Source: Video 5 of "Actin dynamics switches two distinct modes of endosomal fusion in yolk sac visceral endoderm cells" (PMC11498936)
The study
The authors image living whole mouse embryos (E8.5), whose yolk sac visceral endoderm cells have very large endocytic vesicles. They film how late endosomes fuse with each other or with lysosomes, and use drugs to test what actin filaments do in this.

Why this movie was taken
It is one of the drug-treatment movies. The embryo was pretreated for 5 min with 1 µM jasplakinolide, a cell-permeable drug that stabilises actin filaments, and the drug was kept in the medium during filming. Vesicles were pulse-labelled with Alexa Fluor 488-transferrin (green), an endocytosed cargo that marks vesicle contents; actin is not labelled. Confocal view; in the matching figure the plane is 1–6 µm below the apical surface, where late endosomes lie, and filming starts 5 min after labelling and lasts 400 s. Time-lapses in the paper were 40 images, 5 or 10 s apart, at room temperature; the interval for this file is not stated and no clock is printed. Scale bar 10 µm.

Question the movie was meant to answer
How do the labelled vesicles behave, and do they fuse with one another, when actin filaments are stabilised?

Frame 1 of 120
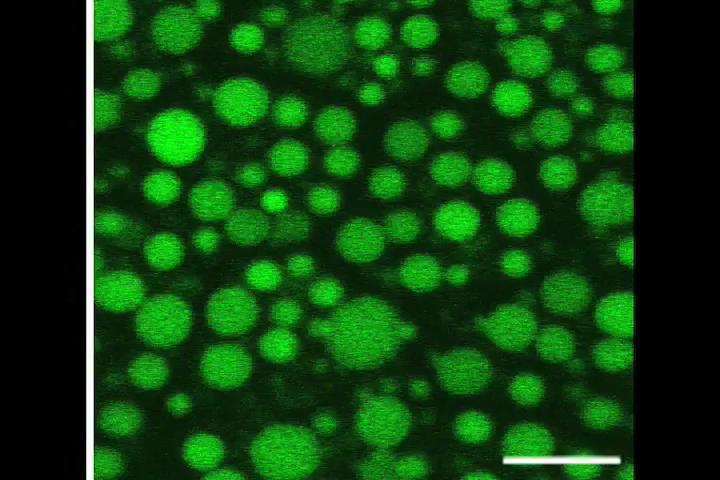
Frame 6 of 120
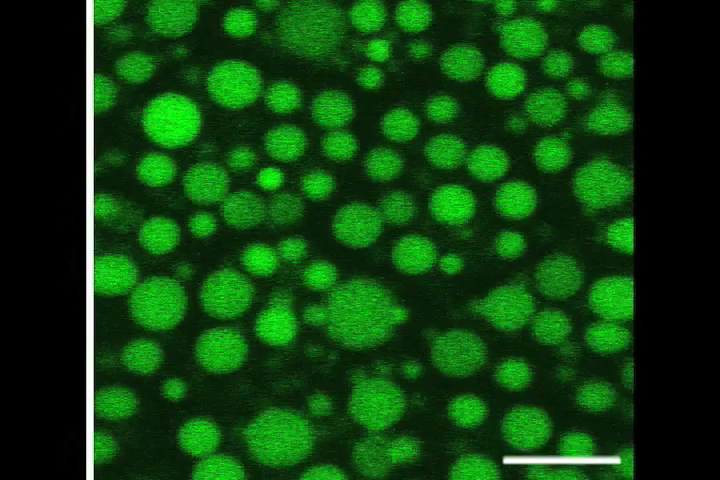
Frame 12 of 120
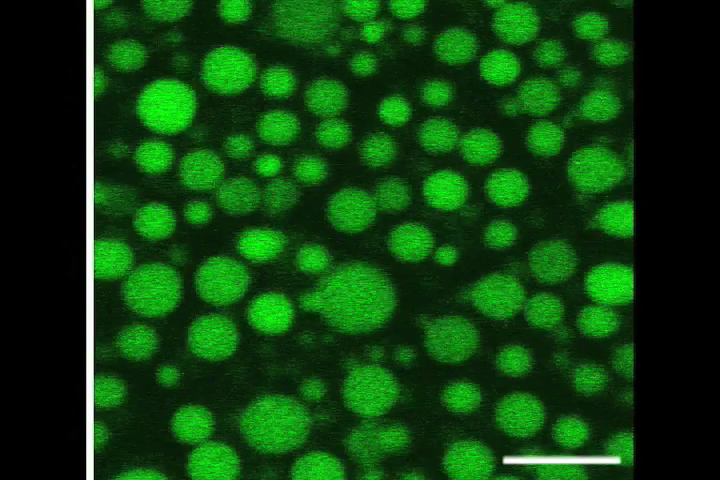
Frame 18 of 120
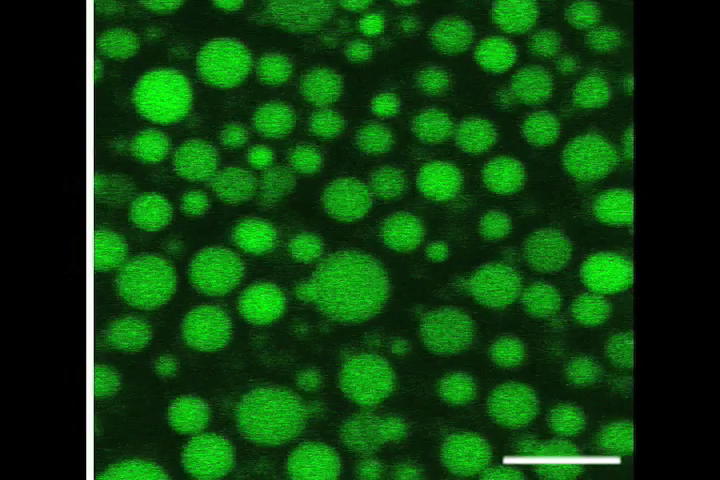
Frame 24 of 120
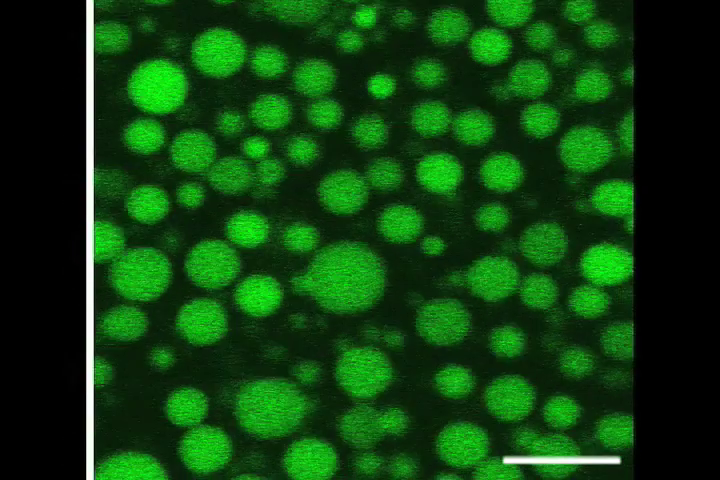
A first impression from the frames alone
Endosomes brighten as they shrink, which plain drainage through a pore does not predict. Seen: individual round endosomes narrow from about 2.5-4 µm to 1.5-2.6 µm, most over several images, while their transferrin signal usually rises about 1.5-2 times. They stay round with no labelled partner merging into them. Established: if a small vesicle simply empties through an open pore into a larger one, it should shrink at constant concentration; Alexa 488 changes little over most endosomal pH values. Inference: something retains transferrin while fluid leaves. Candidates are ion-driven water loss, a pore too narrow for protein to pass as fast as water, or cargo held on receptors. Membrane must leave too, so a combination of slow lysosome fusion and dewatering is plausible. Volume falls more than brightness rises, so some cargo probably leaves as well.

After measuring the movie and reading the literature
Draining endosomes brighten before they vanish
In living mouse yolk sac cells, most endosomes measured while they shrank (5 of 6 in this movie) also became brighter, up to twofold; the source paper already reports this in one untreated endosome but does not explain it.

Two tests that would settle the cause cannot be run on these files: an inert second dye to exclude dequenching, and whole-volume stacks. What follows is firm on the sight and open on the cause.

The endosomes do brighten as they shrink. Of six that passed a strict screen in this movie, five brightened by more than 1.25 times, up to 2.05. Two of the five reached the display ceiling, so their values are minimum ones. The sixth rose only 3%; it fades slowly, then ends as a small bright dot. A looser tracker was less favourable: 12 of 33 shrinkers brightened and 6 dimmed clearly, many of them poorly tracked or drifting out of focus. A general 10-14% jump between frames 78 and 81 was removed. The shrinking discs stay round and evenly filled, with no labelled partner entering. Focus cannot easily make a large sharp disc both smaller and brighter.

The effect repeats in the 15-minute jasplakinolide movie, 10 of 16, where the other six hit the ceiling, and under cytochalasin D, 3 of 3 (one event checked by eye). In the untreated 15-minute movie it is plain by eye but clipped, and the strict count is 0 of 2. The homotypic movies offered no usable shrinker, so they are no control.

The source paper got there first. It states that transferrin intensity 'increased initially and then decreased quickly' in a diminishing endosome, and plots it beside falling diameter and entering lysosomal dextran. It offers no explanation in the parts I read and searched, and its model figure omits it. It also reports heterotypic fusion at 5 minutes under this drug, which can account for such events here, though no lysosome is labelled in this movie.

The first reader's reasoning is partly supported. Emptying at constant concentration does not fit. Brightness times volume stays near 0.8-0.95 early in most events, then falls to 0.2-0.45, as if fluid left first and cargo later. It exceeded 1.1 in none of 28 events, so nothing forces dequenching, but nothing excludes it. A simple pore sieve is weakened, since large dextran enters while transferrin still rises. Membrane-held label is less likely because live discs are filled, yet fixed treated cells show a partial rim, so it stays open. Macropinosomes show related concentration, about 50%, over minutes.

What is left as new is the count, the size and the cargo balance, not the brightening.

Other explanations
1. Dequenching of Alexa 488-transferrin on entry of lysosomal content, by proteolysis or iron loss (about 0.25). For: timing in Fig 3D. Against, weakly: no event rises more than its volume loss allows (0 of 28); that does not exclude it.
2. Label held on the membrane while lumen and membrane shrink (about 0.08). For: fixed jasplakinolide-treated cells show transferrin partly as a rim, though fixation may have washed out the lumen (inference). Against: live discs are evenly filled.
3. Focus change (about 0.05). For: #468 fades as if leaving the plane. Against: large sharp flat discs get smaller and brighter, neighbours do not change, and Fig 3B sections show the change in depth.
4. Gain step or display curve as sole cause (about 0.05). Against: the step was 10-14% and removed, and most onsets are elsewhere. A non-linear display could shrink or stretch the factor.
5. Label arriving from another vesicle (about 0.02). Against: no partner seen.

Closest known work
Nearest: PMC11498936 (source, opened): same cells and event, one untreated endosome plotted, no mechanism. Next: PMC9203271 (opened): macropinosomes in macrophages shrink to about 20% volume while luminal 70 kDa dextran rises about 50%, through Na+ and Cl- exit. Same: partial concentration of fluid cargo on shrinkage. Different: about 10 min, another cell type, no lysosome pore. Left as new: counts over several endosomes, size of the rise, and the cargo balance, not the brightening. PMC8186482, PMC5026700 and PMC3466183 were seen as search openings only, not opened.

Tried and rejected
Radial-profile fits were noisy and failed for #148; replaced by the 2D disc fit. Log-log slopes mixed early and late phases, so were not used. I looked for brightness rising more than volume loss allows, which would point to dequenching: 0 of 28. Tracker counts were not used as rates. My earlier use of Video 1 as a negative control was dropped: it has no strict shrinker. Video 3's event was rejected by eye. Video 4 was not opened.

